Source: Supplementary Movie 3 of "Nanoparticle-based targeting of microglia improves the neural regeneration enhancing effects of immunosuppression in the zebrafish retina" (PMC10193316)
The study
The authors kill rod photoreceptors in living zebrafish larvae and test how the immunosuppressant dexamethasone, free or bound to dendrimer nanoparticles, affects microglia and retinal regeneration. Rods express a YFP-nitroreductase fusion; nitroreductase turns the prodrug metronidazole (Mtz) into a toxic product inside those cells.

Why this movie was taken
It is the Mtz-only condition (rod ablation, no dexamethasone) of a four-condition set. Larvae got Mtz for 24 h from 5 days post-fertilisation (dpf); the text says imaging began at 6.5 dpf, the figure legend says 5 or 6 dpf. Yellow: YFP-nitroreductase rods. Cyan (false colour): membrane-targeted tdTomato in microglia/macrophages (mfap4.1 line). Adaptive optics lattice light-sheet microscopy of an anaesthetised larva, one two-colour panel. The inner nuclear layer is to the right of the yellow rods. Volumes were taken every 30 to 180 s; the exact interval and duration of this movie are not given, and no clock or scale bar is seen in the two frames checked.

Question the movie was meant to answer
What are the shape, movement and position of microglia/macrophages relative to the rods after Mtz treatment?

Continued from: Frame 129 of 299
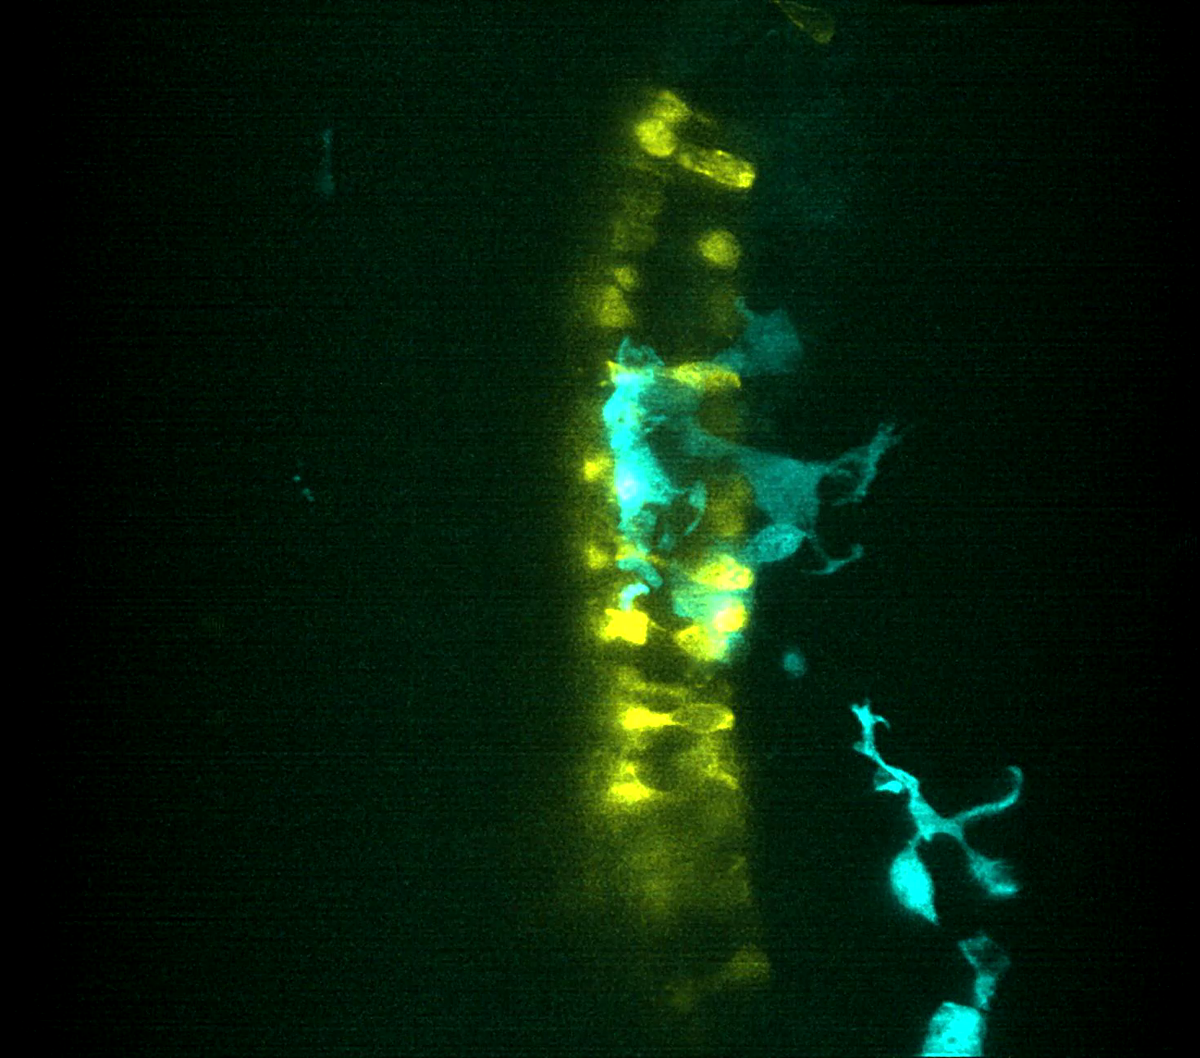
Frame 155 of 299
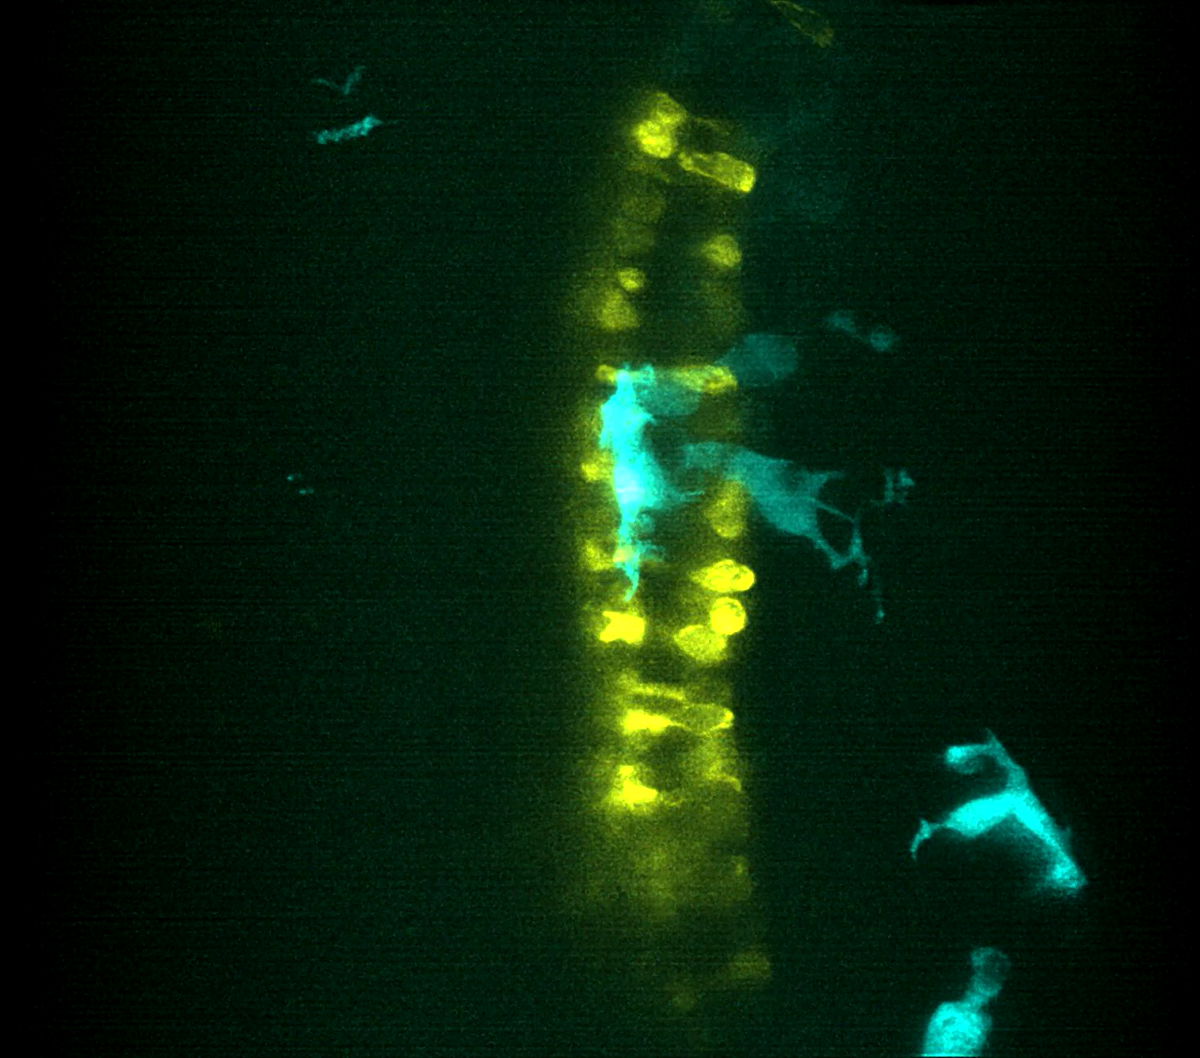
The macrophage over the rod somata lets go without removing them, so this deep entry was another contact and release rather than bulk engulfment. Its patch first spreads outward while a tail reaches inward. One volume later the patch is gone, all three bright somata keep their YFP and shape, and a bright rounded body sits just inside the rods. This is probably the same cell backing out; it then shrinks to a ragged remnant and disappears, by leaving the plane or passing beneath its neighbour.

The resident phagocyte loses its curved segments and compacts into a dense column along the outer rods. Its thin tail nears the large clump but ends short of it, and that clump persists. The stalked rod's outer clump is now a narrow remnant with about a third of the YFP it had at the start, still joined by a thin neck to its soma, and the clump at the column's other end has about half. Untouched outer clumps have kept most of theirs. This fits nibbling, but a shifting optical section could still mimic it.

Deeper, the arbor's rod-directed branch thins to a thread and retracts as the cell thickens and shifts away from the rods, so its searching led to no arrival. Outside the rods, a fine labelled process repeatedly reshapes, probably part of another macrophage.

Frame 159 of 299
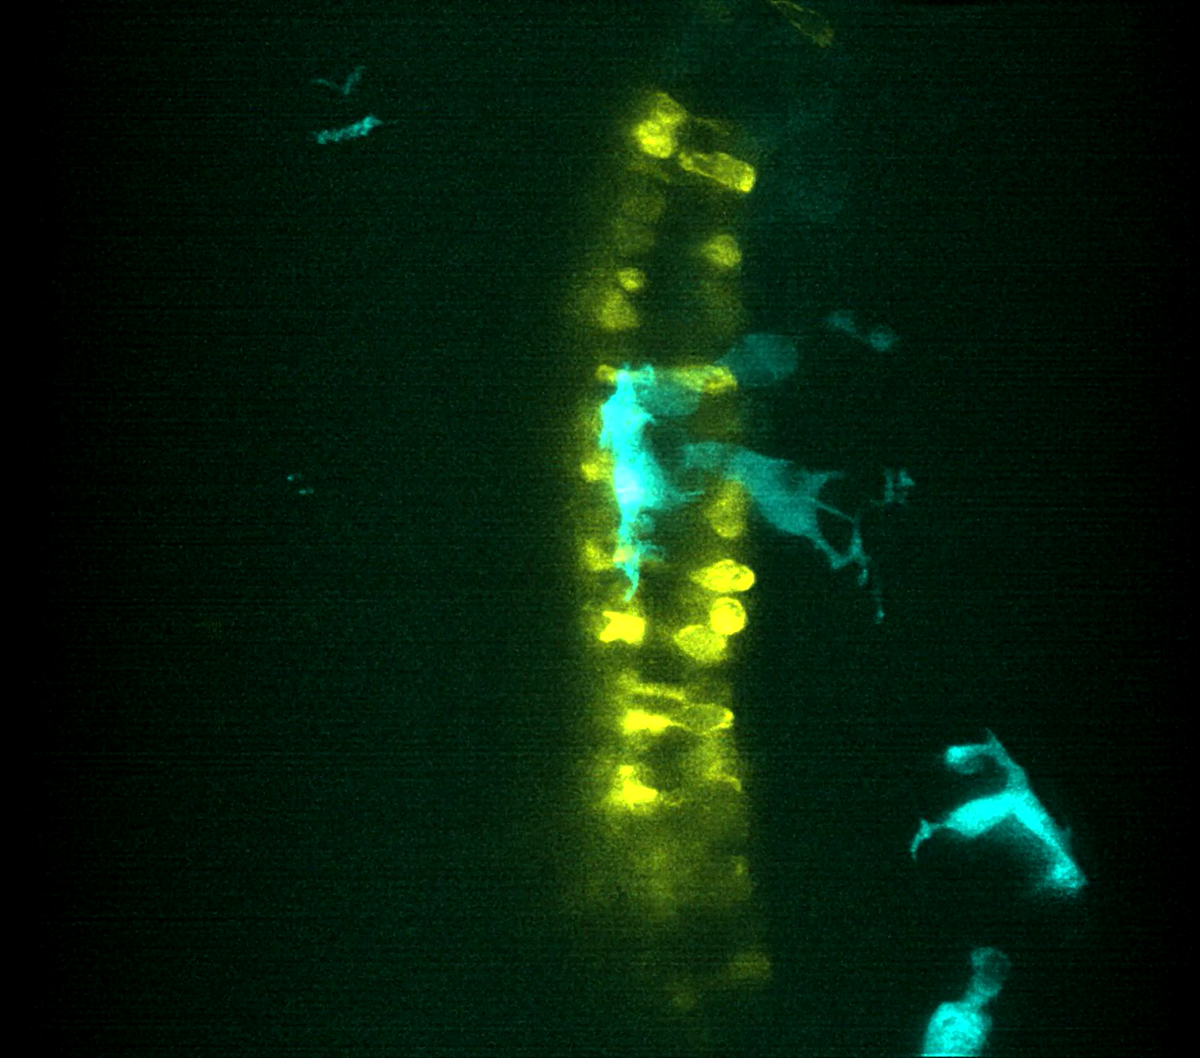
The phagocytes and rods show no visible change over this interval. The resident phagocyte remains a dense column along the outer rods, with its thin tail still short of the large clump. The stalked rod keeps its narrow outer remnant, neck and soma. The column's neighbour keeps the same branched process in the inner retina, the three released rod somata keep their YFP and shape, and the deeper macrophage keeps its thickened, hooked form away from the rods.

Since processes this fine were rebuilt between earlier volumes, this is most likely one volume held over several movie frames, not a pause in actin-driven probing. The interval therefore adds nothing on whether the column is clearing outer rod material. The released somata have already lasted several volumes; later loss of their YFP would suggest delayed death or nibbling, while persistence would strengthen the contact-and-release reading.

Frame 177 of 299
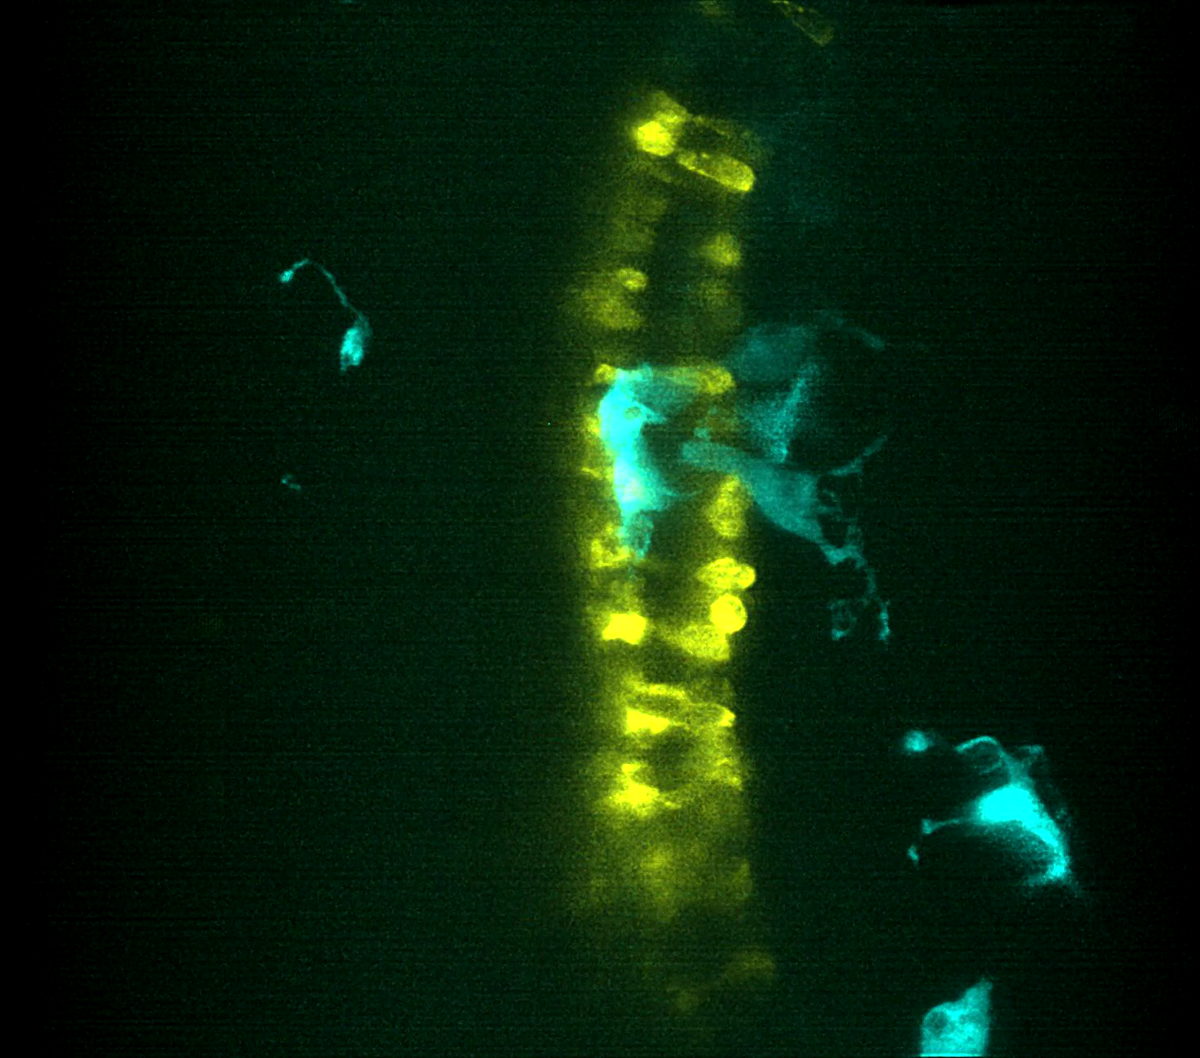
The macrophages keep searching with fast, reversible protrusions, while the rods they released remain. The three somata keep their YFP through several further reshapings, which strengthens contact and release.

The resident phagocyte withdraws its tail from near the large clump and thickens over the outer rods. A small membrane loop recurs beside the lower end of its body in most volumes and enlarges in the last. YFP lies next to the loop, in the rod clump there, rather than clearly inside it, so it is more likely a ruffle or an empty cup than a phagosome holding rod material. The stalked rod keeps its thin YFP neck.

Its neighbour extends a long process parallel to the rods, ending in a loop that flattens and then breaks into short branches. Beside it, a faint membrane fan spreads just inside the rods, either a new arrival or an unfolding sheet.

Deeper, the arbor-bearing macrophage repeatedly cups and retracts toward the rods, and its neighbour absorbs its lobe. Outside the rods, the small labelled process rounds up, then re-extends farther along the layer, probably a migrating macrophage.

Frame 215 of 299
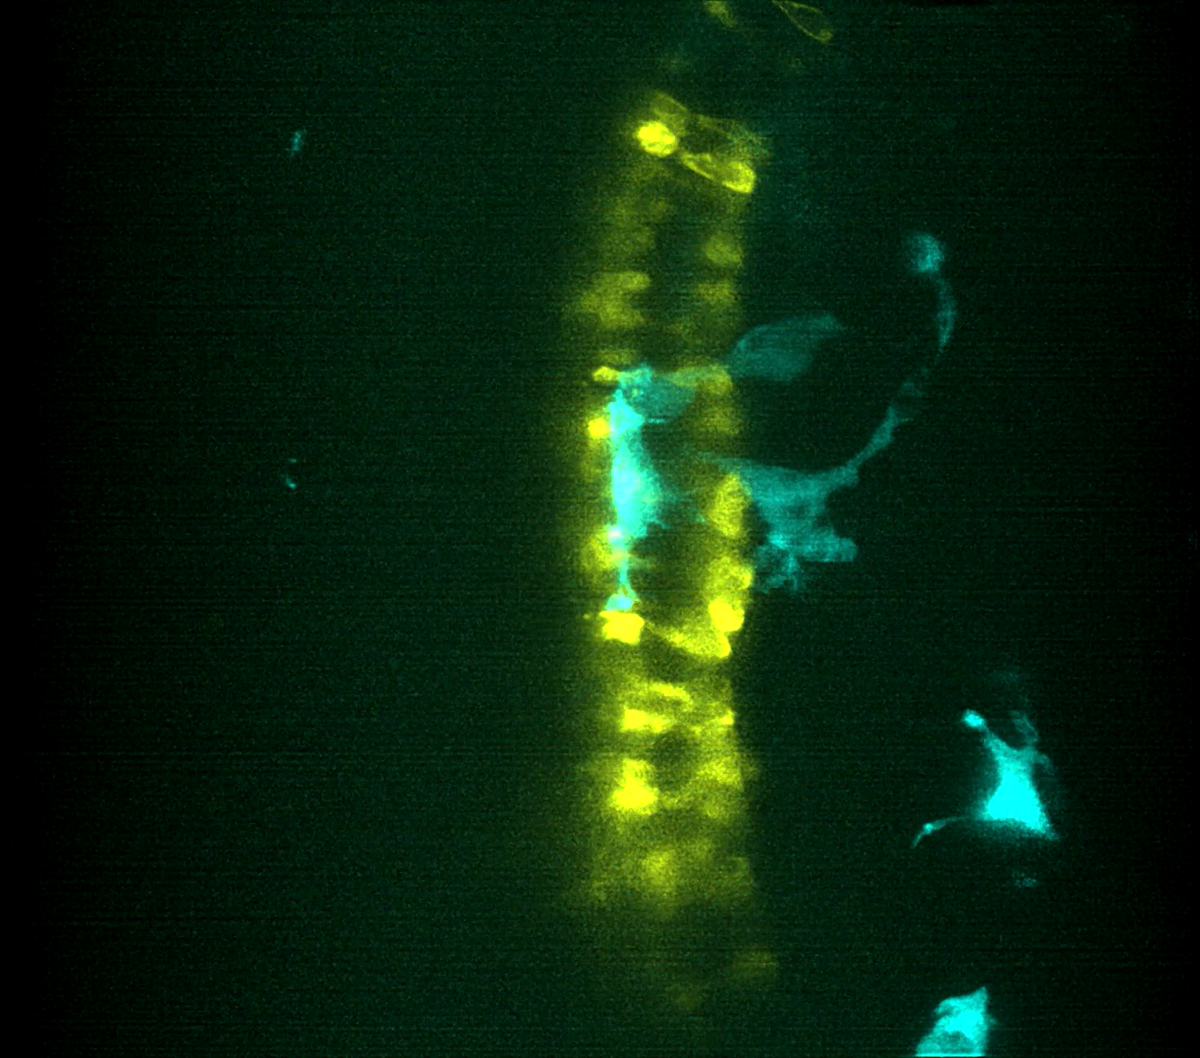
The phagocyte's neighbour reverses the direction of its search while its body stays beside the rods. It withdraws the long process described earlier, and a branch on the opposite side grows steadily into a long arm with a swollen tip. In the last step ruffled lobes appear against the rod somata, either its remaining branches collapsing or another cell arriving.

The resident phagocyte narrows and, after extending and withdrawing its tail, plants a small foot on the large outer clump, which persists. Its membrane loop is no longer clear. A YFP clump brightens beside its thinned body, and a dim soma brightens in line with it, so a whole rod is probably moving into the optical section rather than being uncovered. The stalked rod keeps its thin neck.

Of the released somata, only the one nearest the neighbour dims, slowly and by about a seventh, before any labelled cell is back over it; the other two hold their YFP. A depth shift is likelier than uptake.

The membrane fan vanishes early, the deeper arbor loses branches, and the process outside the rods fragments and largely leaves the plane.

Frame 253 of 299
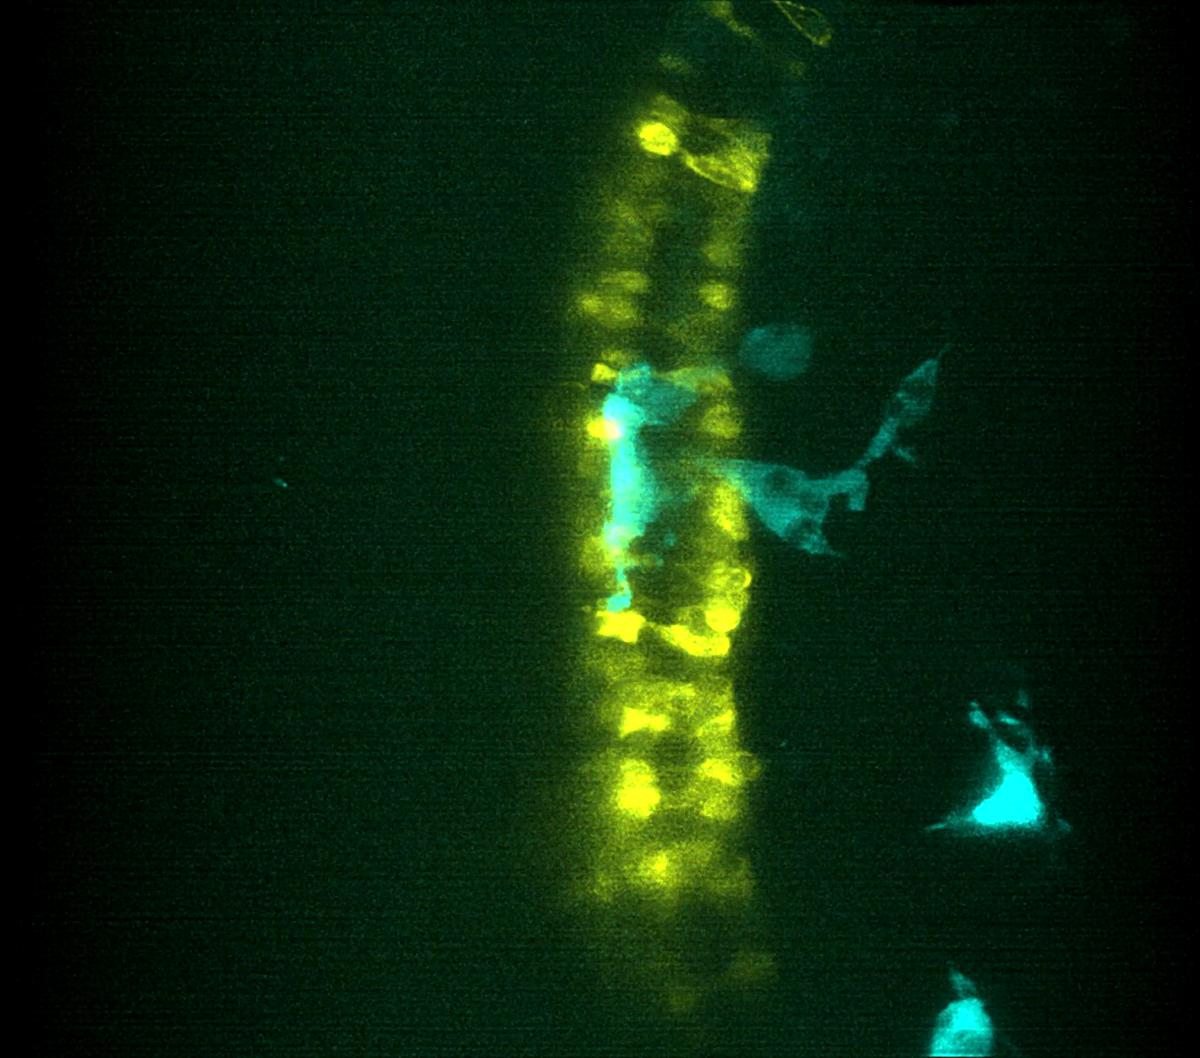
A macrophage makes a fast raid on the rods and leaves without visibly removing one. Membrane first stretches across the released somata toward the outer clumps. One volume later a bright, lobed cell sits over the brightest soma, then narrows into a streak pointing inward and is gone by the next volume, leaving a faint trace. The soma keeps its YFP, so contact and release again fits best. The earlier ruffled lobes may have been this cell arriving, because the neighbour's body is smooth once it appears.

The soma beside the brightest one now has a clear bright rim and dimmer centre. This lasts several volumes and could mark injury, or just a new optical section.

The neighbour steadily retracts its long arm into a shorter, flattened process, and dark round spaces appear in its body, without visible YFP. The dim upper phagocyte, which has spanned the rod layer since the start, rounds up at its inner end. The resident keeps its foot on the large clump and overlaps another clump at its outer edge, which brightens rather than fades under it, while the deeper arbor keeps reshaping without advancing.

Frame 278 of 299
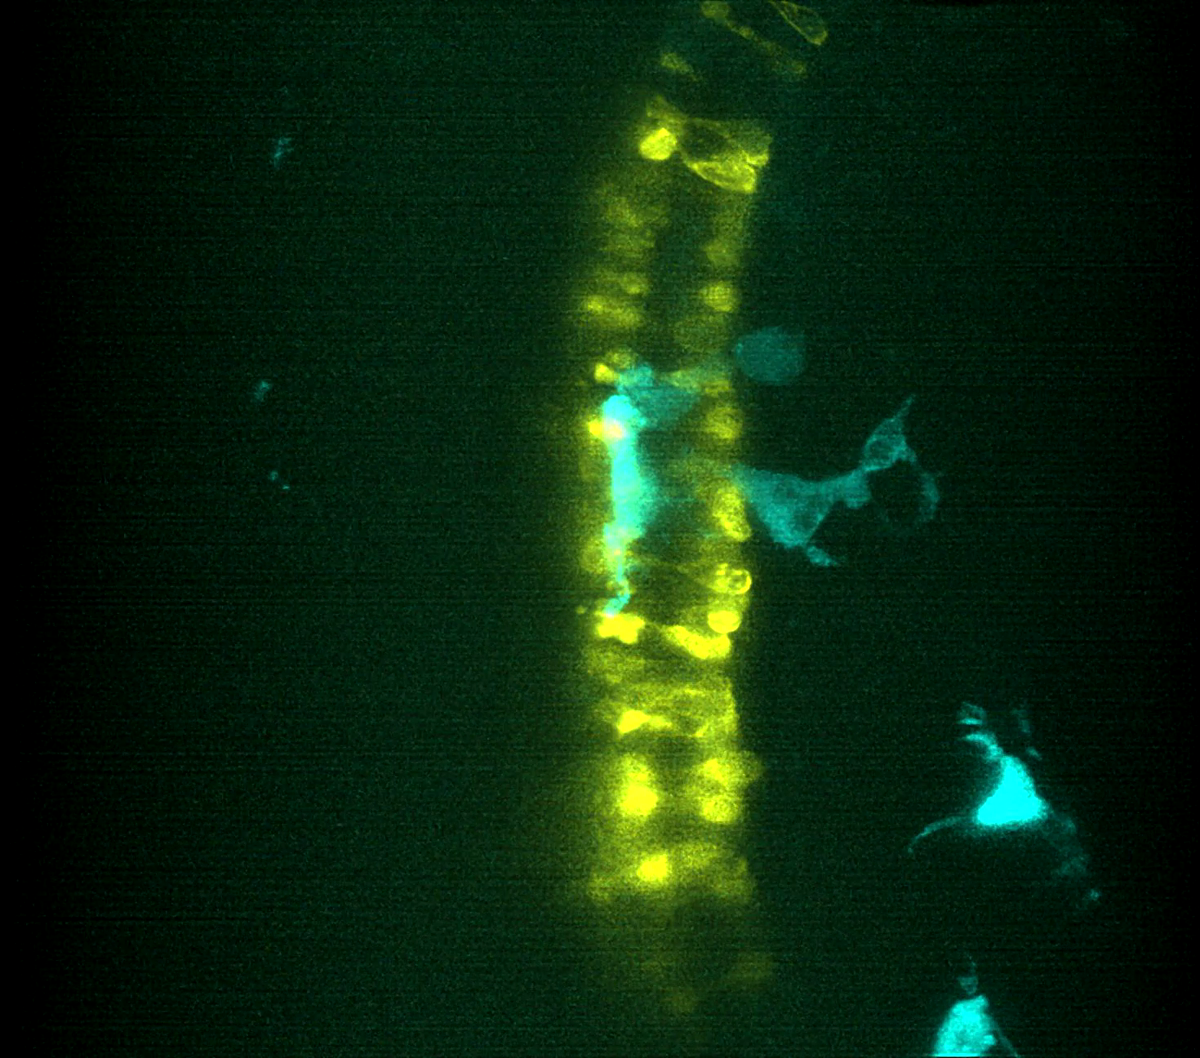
The macrophages' searching is now directed mostly at the inner retina, and the rods survive it. The neighbour keeps its body against the rod somata while the end of its inner arm sprouts fine branches, which curve over several volumes into a broad loop around an unlabelled space. This could be a process wrapping a retinal cell or a phagocytic cup, but no YFP is inside. Another process from its body thins, retracts and re-forms as a cupped foot, so local actin remodelling probably continues without migration.

The released somata keep their YFP with no labelled cell back over them, further supporting contact and release. The rim-bright soma gains bright inner spots progressively over several volumes while no phagocyte covers it. That could be YFP clumping inside an injured rod, although a slowly changing optical section would look similar.

The resident narrows slightly but keeps its column and foot. The deeper arbor extends a fan away from the rods and a curved tip toward them, while its body stays put. Small labelled fragments reappear outside the rods, perhaps macrophage processes re-entering the plane.

